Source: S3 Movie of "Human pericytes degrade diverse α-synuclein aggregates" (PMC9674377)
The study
The authors expose cultured primary human brain pericytes (vascular mural cells that regulate the blood-brain barrier) to five structurally distinct fibrillar forms of α-synuclein, the protein that aggregates in Parkinson's disease, and follow the protein and the cells over time.

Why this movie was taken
It is one of a set of live recordings, one per fibril type. Here pericytes were given 100 nM fibrils65 (human wild-type α-synuclein assembled at pH 6.5, then sonicated into short fragments) tagged with the dye ATTO-647, for 4 h, then washed and imaged at 37°C with a 20x objective. Left panel: red fluorescence alone, presumably the ATTO-647 tag. Right panel: the same field, red over a grey transmitted-light image of the cells. The tag reports where the dye is, not whether the protein is intact. The clock (apparently h:min) runs from 00:00 to 119:40, about 20 min per distinct frame; methods state capture every 5 min. The length of the bar above the clock is not given, nor is the cell donor.

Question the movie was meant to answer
What happens to the labelled α-synuclein, and to the cells exposed to it, over about five days?

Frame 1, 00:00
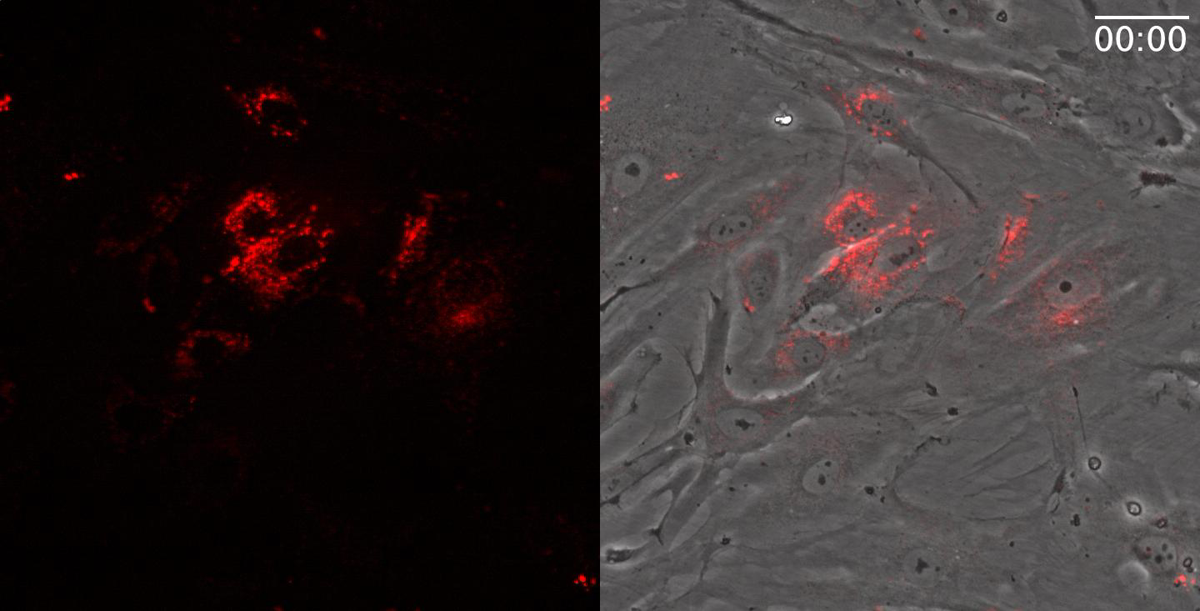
Human brain pericytes wrap capillaries in life, supporting the blood-brain barrier and helping to clear material from around the vessel. Here they form a crowded, flat monolayer of broad, elongated cells, many with an oval nucleus and dark nucleoli visible in transmitted light. Sonicated α-synuclein fibrils are too large to diffuse through a membrane. In other cell types they bind surface proteoglycans and other receptors, enter by endocytosis and travel to lysosomes, where proteases can break them down; some may instead damage the vesicle, escape and seed the cell's own α-synuclein. Because the free fibrils were washed away, the movie follows a nearly fixed load, asking whether cells degrade, retain, expel or share it, and whether they stay healthy.

Uptake has already happened in a subset of cells. The ATTO-647 tag sits in dense puncta that ring dark, unlabelled nuclei, as expected for cargo gathered in perinuclear late endosomes and lysosomes, although no organelle marker confirms this. Loading is very uneven: two neighbouring central cells hold much of the signal, several others carry fainter rings, and many show almost none. Cells probably differ in endocytic activity or in local fibril exposure. A few isolated clumps could be fibrils stuck outside cells. The loaded cells remain spread and attached, with no obvious early toxicity.

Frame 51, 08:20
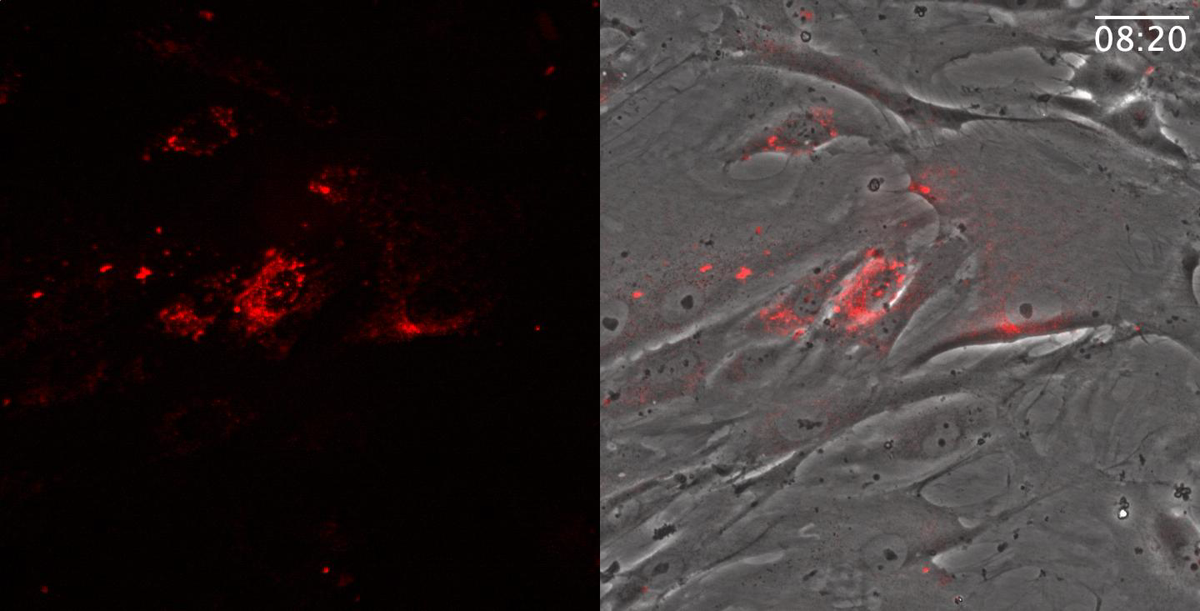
The pericytes are holding their cargo in vesicles while they crawl, reshape and slide past one another. The upper loaded cell moves well to one side with its ring of tagged puncta still around its nucleus. The central pair gradually separates, each cell taking its own load, so the tag appears to follow its host cells without obvious exchange. Dynein-driven clustering of endolysosomes near the centrosome probably keeps the cargo perinuclear.

The distribution still changes with cell shape. The narrow loaded neighbour shifts and shortens, bunching its puncta, while the broad cell beside it gathers its haze of fine puncta against a raised, probably retracting edge. The brighter central cell also narrows and gains bright margins in transmitted light, with puncta now overlapping its nucleus; it is probably thickening, and neither division nor death is evident.

The isolated clumps noted earlier also travel and change spacing, so cells are probably carrying them, on the surface or inside. Fainter rings dim, but focus or bleaching could mimic degradation.

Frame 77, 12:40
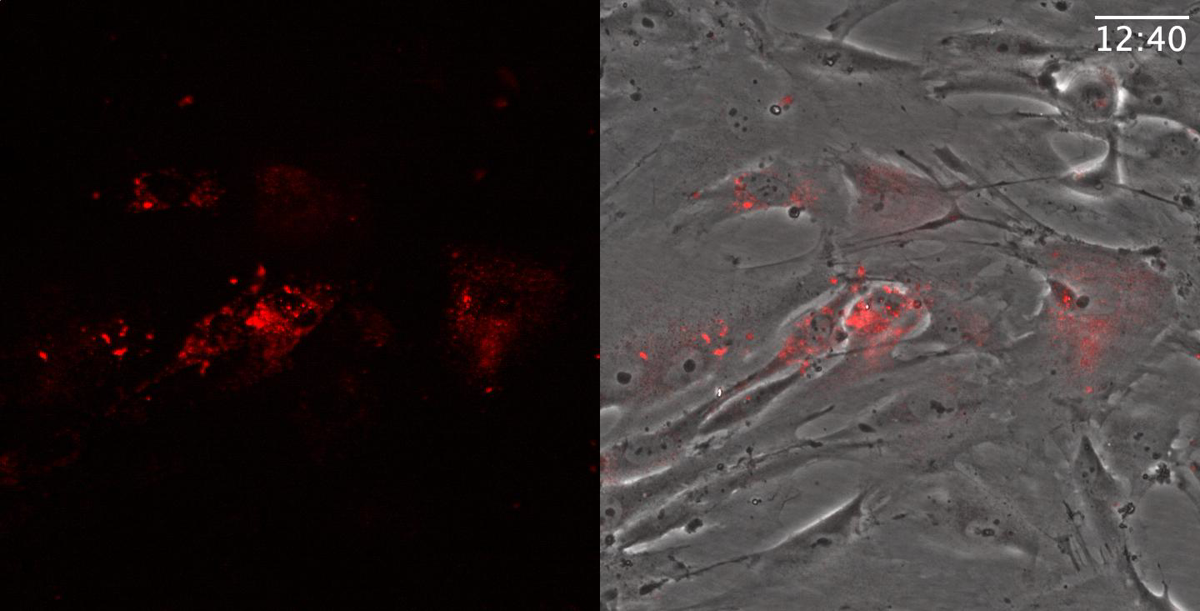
The pericytes keep their tagged cargo while changing shape and position, and cargo location again follows cell mechanics. The broad loaded cell pulls away from the central pair: its left side narrows into a tail holding a bright cluster of puncta, which shifts slowly until 12:00. By 12:40 the cluster is back at the cell body. That slow-then-quick sequence fits adhesions resisting, then releasing under actomyosin tension, sweeping the vesicles along with the tail.

The central cell's ring becomes lopsided, with most puncta massed beside the nucleus, probably around the centrosome. Its narrow neighbour elongates back alongside it, so the earlier separation was temporary; with the two overlapping, transfer between them cannot be excluded.

A faintly labelled cell moves in beside the upper ringed cell and spreads, both keeping distinct loads. A weakly labelled pericyte farther away has rounded up by 12:40; division, contraction or distress could explain it. Loaded cells show no clear clearance or death.

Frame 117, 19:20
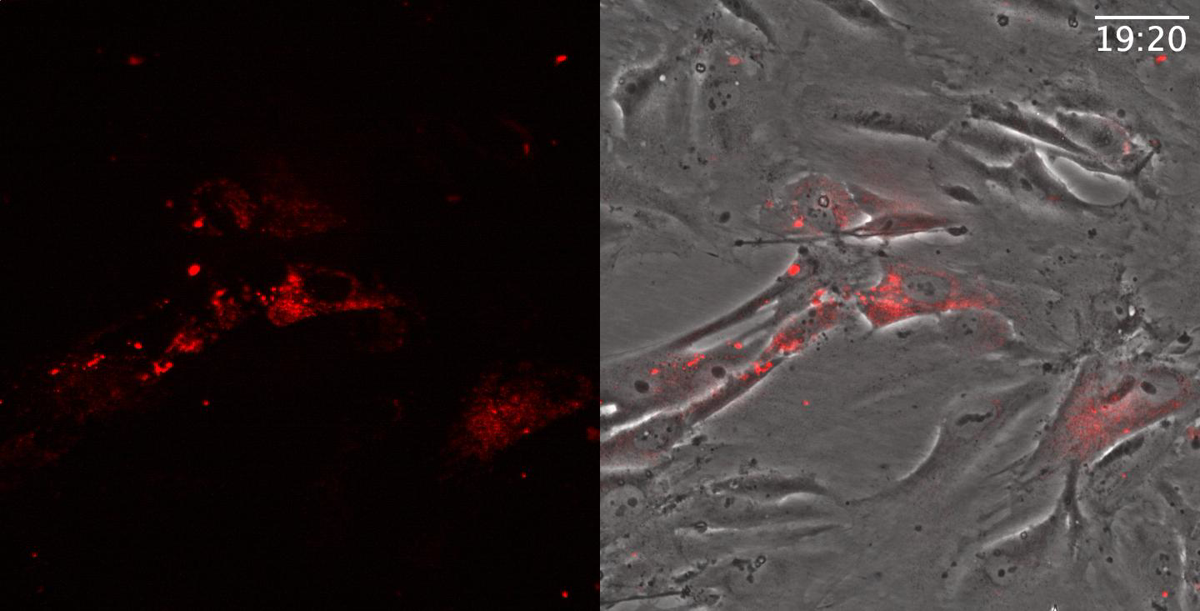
The central pair separates again, each cell keeping its own cargo, so prolonged overlap did not produce an obvious wholesale transfer. They part mainly between 14:40 and 17:20. At 16:00 a thin labelled strand still spans the gap; it could be a stretched tail or a membrane bridge, and small exchanges would be missed here. The narrow cell then aligns with its loaded neighbour on the far side. The central cell flattens, showing a clear nucleus with most puncta massed to one side and others lining a new, long process. This probably reflects a perinuclear endolysosome pool feeding microtubule tracks, or vesicles drawn along as the cell elongates.

The broad cell migrates away with its haze of puncta gathered more compactly. A bright clump enters the field at about 16:00 and travels toward the central cells, probably carried by an incoming pericyte.

The pericyte that had rounded up elongates again by 19:20, arguing against death; more than three hours rounded favours contraction over ordinary mitosis, without excluding division. Loaded cells remain motile, without clear clearance.

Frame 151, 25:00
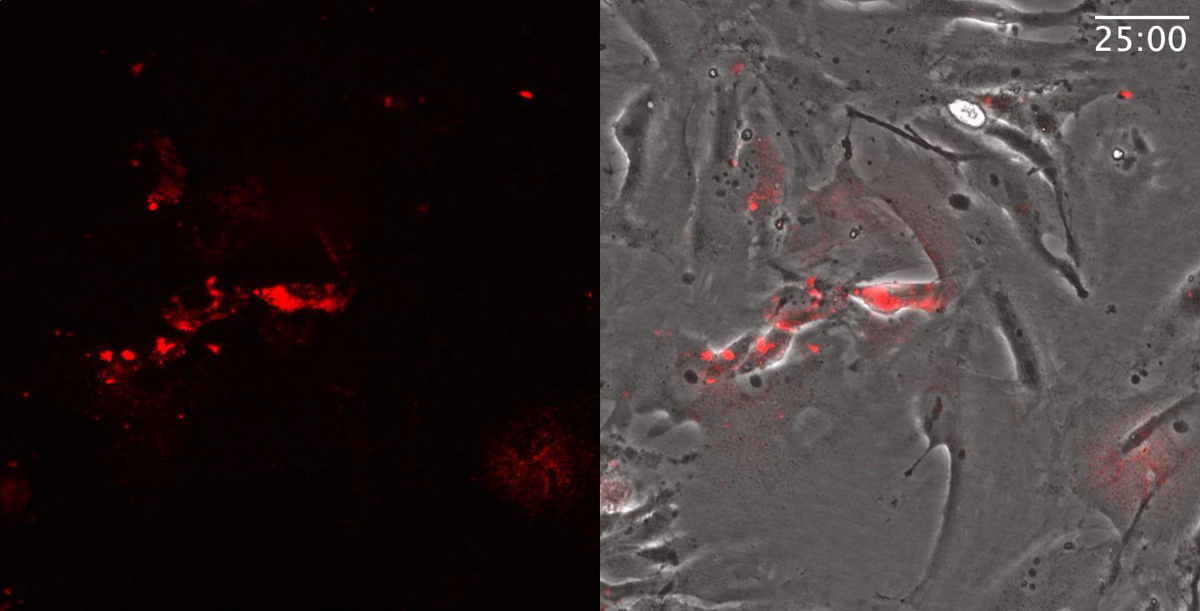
The loaded pericytes are contracting and retracting while still keeping their cargo. The central cell draws in its long process by about 22:00, then narrows into a thick, bright-edged strip by 25:00, packing its puncta against the nucleus. Its stronger signal therefore probably reflects crowding, not new uptake. The neighbouring chain pulls in its long tails, mainly between 22:00 and 23:20, and its large clumps bunch together. A haze of fine puncta now lies across a flat sheet beside them, probably a spread or underlying cell whose vesicles have dispersed. The broad distant cell also spreads its puncta more widely and looks dimmer, which spreading could explain without degradation.

A granular, blebbed body with faint tag enters by 20:20, resembling a dying cell. Its earlier history lies outside the field, so its death cannot be attributed to fibrils. Separately, a weakly labelled or unlabelled pericyte rounds up by 24:00; its smooth outline at 25:00 suits mitosis, but no division is visible yet.

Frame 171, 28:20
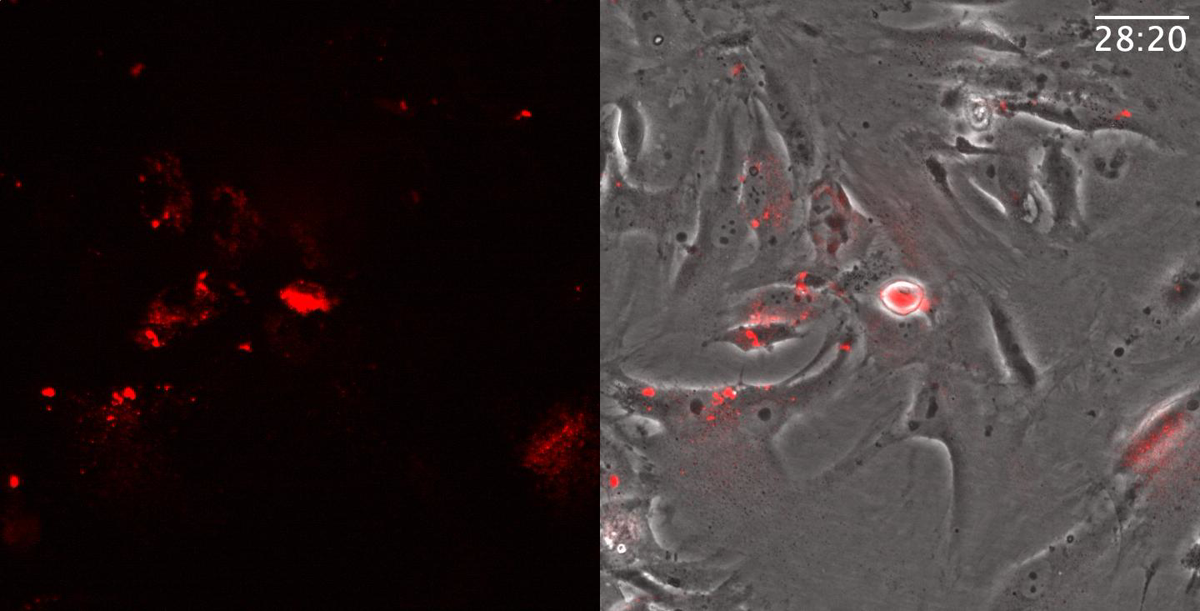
The most heavily loaded pericyte is rounding up with its cargo inside. Its bright strip shortens through 26:00, becomes a lens by 27:20 and is nearly spherical with a smooth halo by 28:20, while the tag compacts into one dense mass with some puncta at the margin. Loss of adhesion with cortical actomyosin contraction probably drives this. It could precede division, detachment or death, or reverse as in the earlier rounded cell. A faint puncta ring beside it probably belongs to a separate, flatter cell.

The earlier rounded pericyte loses its smooth halo after 26:40 and becomes a small granular body without visible daughters. This weakens my mitosis reading and favours death; its weak or absent tag gives no clear link to fibril load.

The neighbouring chain loosens as one cell flattens and the large clumps separate from it. The broad distant cell narrows and its tag brightens again, supporting spreading rather than degradation as the cause of its earlier dimming.

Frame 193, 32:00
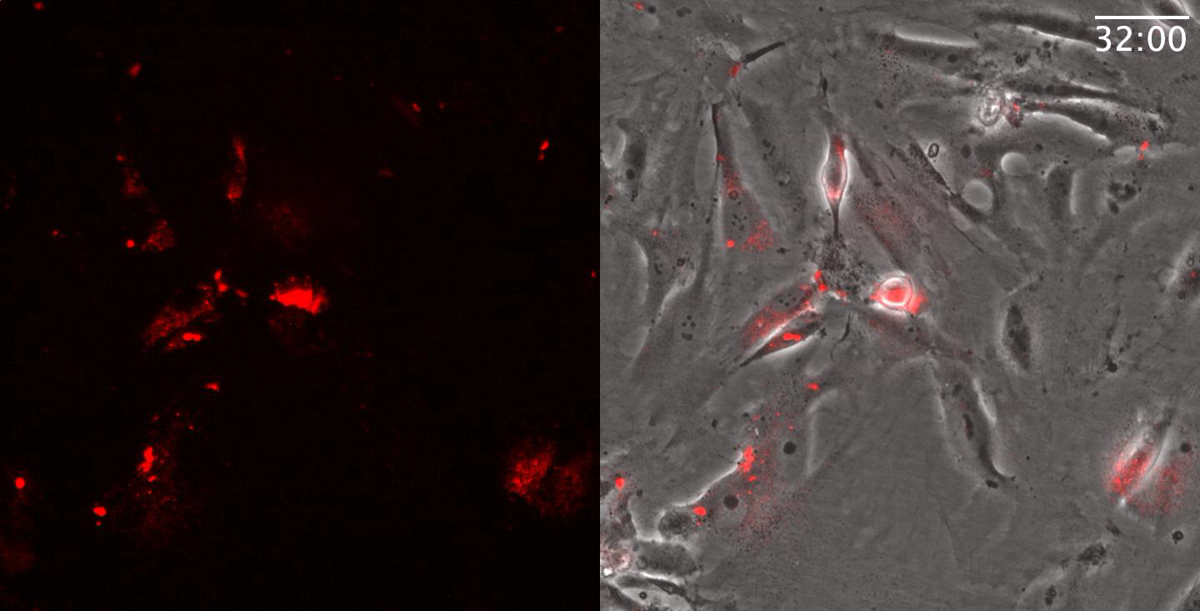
The heaviest-loaded pericyte stays rounded through 31:20 without dividing, which makes ordinary mitosis unlikely. By 32:00 its bright halo has weakened and the tag spreads beyond the sphere in a fan along one side. It may be re-attaching there, or part of this load may lie in a flat cell beneath; death is not excluded, but it shows no fragmentation or obvious loss of cargo.

The faintly labelled pericyte beside the upper ringed cell now contracts too, narrowing by about 29:00 into a bright-edged spindle, with a thin tail by 32:00. Its puncta crowd together and brighten, again without needing new uptake. The ringed cell itself only tapers, keeping its own puncta.

In the lower chain, a long curved process thins and its upper part disappears between 29:20 and 30:00. The cell edge then withdraws more gradually, probably under actomyosin tension after adhesions release, and the large clumps move with it.

The broad distant cell's tag becomes two patches on either side of a bright-edged strip by 32:00. With no prior rounding, an overlapping cell or internal redistribution is likelier than division.

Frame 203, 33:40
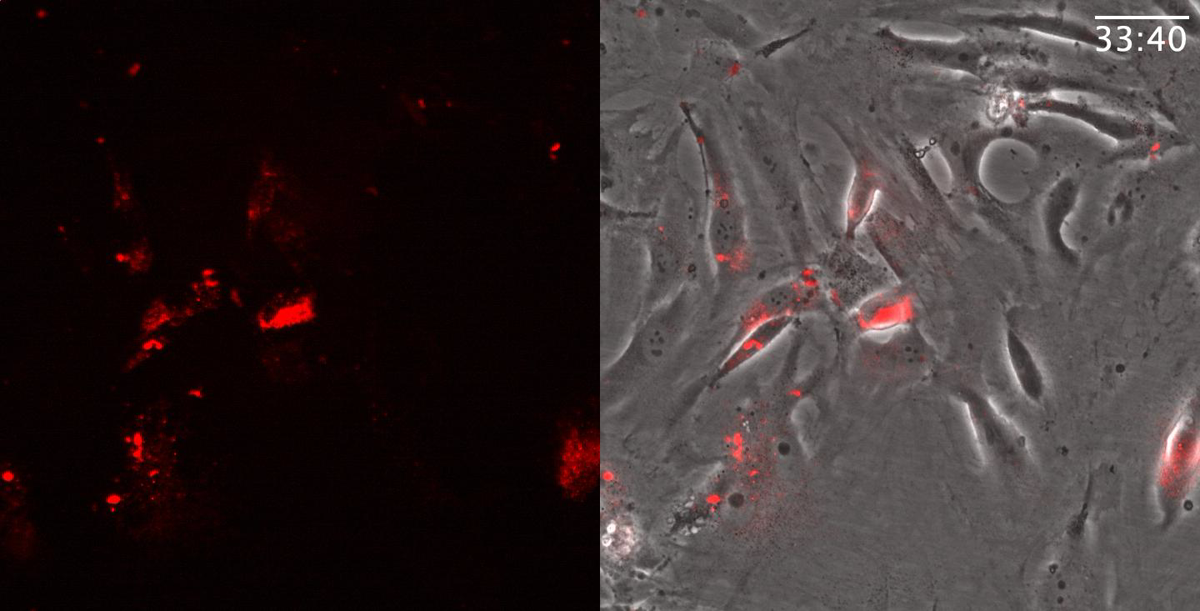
The heaviest-loaded pericyte is re-attaching and flattening with its cargo still inside. It loses its spherical halo mainly between 32:20 and 33:20, then becomes a low, oblong cell with the tag drawn into a dense band across it. No second daughter appears and the tag does not scatter, so this was probably reversible contraction rather than division or terminal death.

The faintly labelled spindle above it also relaxes: it opens from about 32:40, and its puncta fan out and look dimmer. This is the reverse of its earlier crowding and again needs no degradation. The broad distant cell migrates to the field edge; its two patches no longer show as clearly separate, although the outer one may simply have left view.

Among the weakly labelled cells, a smooth round clearing widens, mostly between 32:40 and 33:20. It is probably a gap or tunnel pulled open by tension in thin cells, though a large vacuole is possible.

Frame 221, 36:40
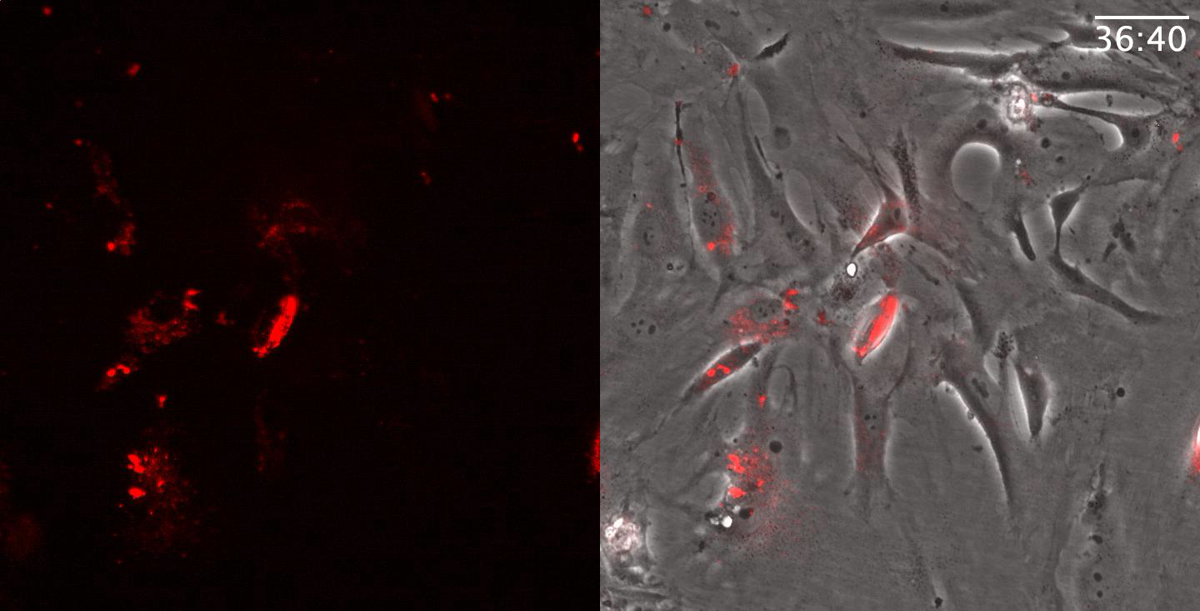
The heaviest-loaded pericyte does not finish flattening: it spreads its cargo into a broad, uneven patch until about 34:40, then turns and contracts into a bright-edged lens by 35:40, with the puncta compressed into a stripe. Contraction and spreading therefore alternate in this cell, without visible loss of cargo. As it turns, a smooth gap opens beside it, and the faintly labelled flat cell beneath, with its own nucleus, moves away and narrows into a column by 36:40. That supports two distinct cells, so part of the earlier fan probably belonged to this one.

The granular cell patch between the loaded cells shrinks and darkens, mainly after 35:20, with a bright refractile body appearing by 36:40. It may be dying, but it carries little tag.

The round clearing among weakly labelled cells shrinks while another widens across a thin strand, favouring gaps over a vacuole. In the lower chain, the large clumps draw closer, while the cell above spreads its puncta around a clear nucleus.

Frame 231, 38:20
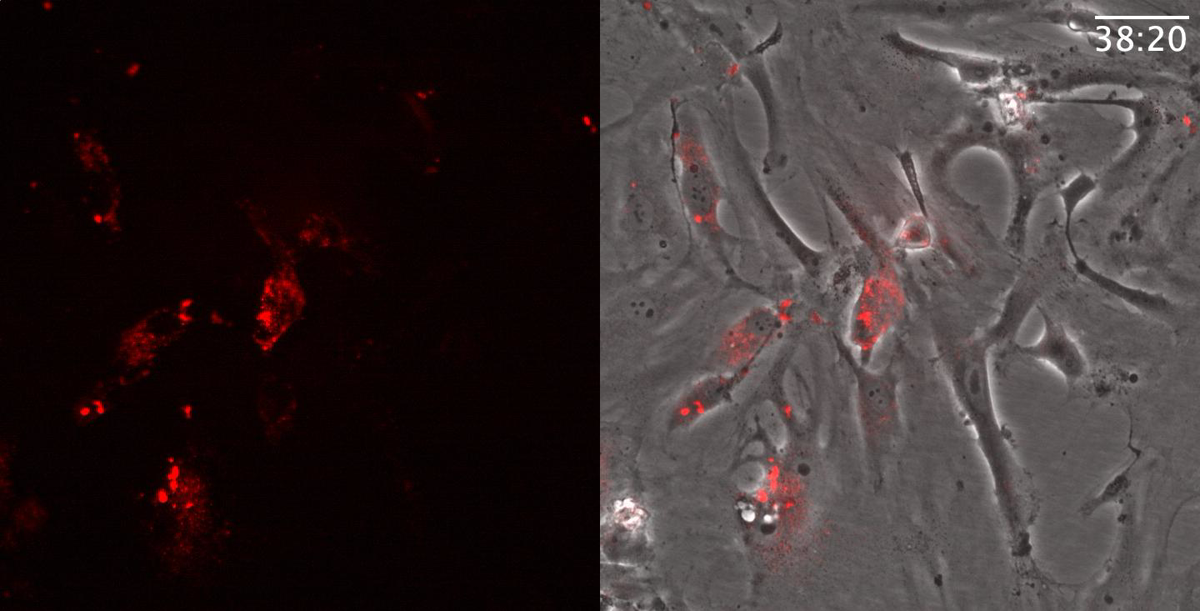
The heaviest-loaded pericyte swings back from contraction to spreading, its second such reversal. Its lens holds until 37:00, opens on one side by 37:20, and by 38:20 is a broad oval whose compressed stripe has resolved into separate puncta around a paler area, probably the nucleus. The cargo therefore stayed in discrete compartments, and its total signal is close to that of the rounded stage, so the dimmer look needs no degradation.

The faintly labelled neighbour above it, the earlier spindle, does the opposite: its triangular body shortens and by 38:20 becomes a small, bright-edged knob beside a thin, dark process. Contraction is likelier than death so far, since it shows no blebbing. The other faintly labelled cell, beneath, stays a column.

Weakly labelled cells also pull into dark cords as smooth gaps open, mostly by 38:00. This suggests monolayer-wide tension and weakening adhesion, not a response restricted to heavily loaded cells. The refractile body on the granular patch fades and is gone by 38:20, leaving debris-like granules, consistent with death or detachment of little-labelled material. The broad distant cell has left the field, so its lost signal is not clearance.

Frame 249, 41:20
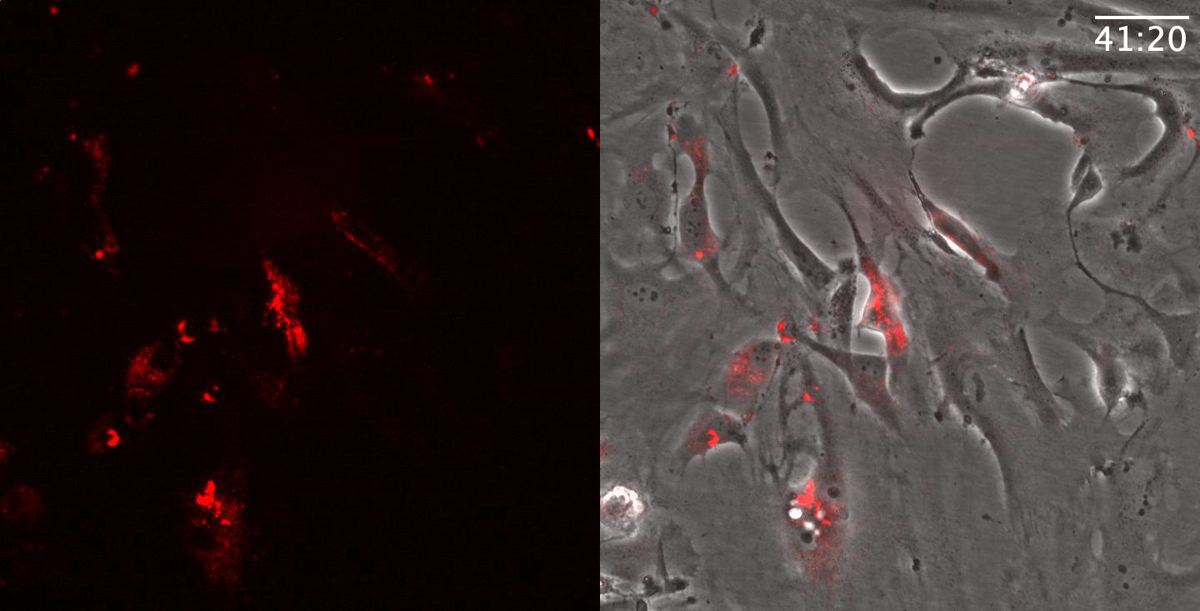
The pericyte sheet is pulling apart further, and the loaded cells are reshaping within it. The heaviest-loaded cell narrows from an oval into a slanting strip as a gap opens below it from about 38:40 and widens along its side. Its puncta crowd into a column without visible loss. Unlike its earlier rounding, it stays elongated, perhaps held by adhesions at both ends.

Its faintly labelled neighbour confirms that its contraction was reversible: the knob extends a process by 40:20 and is a spindle by 41:20, its puncta aligned along it. Nearby, weakly labelled cells retract into cords around a much larger gap, expanding mainly after 39:20. Smaller gaps flank the narrowing upper ringed pericyte, again suggesting shared tension.

In the lower chain, two large lobes that have lain joined as an arch in this cell since about 33:40 look separate at 38:20 and close into a horseshoe by 40:00, while the clumps in the cell below cluster beside bright vacuole- or droplet-like bodies. The horseshoe is therefore mostly an old clump changing shape, not a new one; at this resolution, neither endolysosome fusion nor fibril growth can be established.

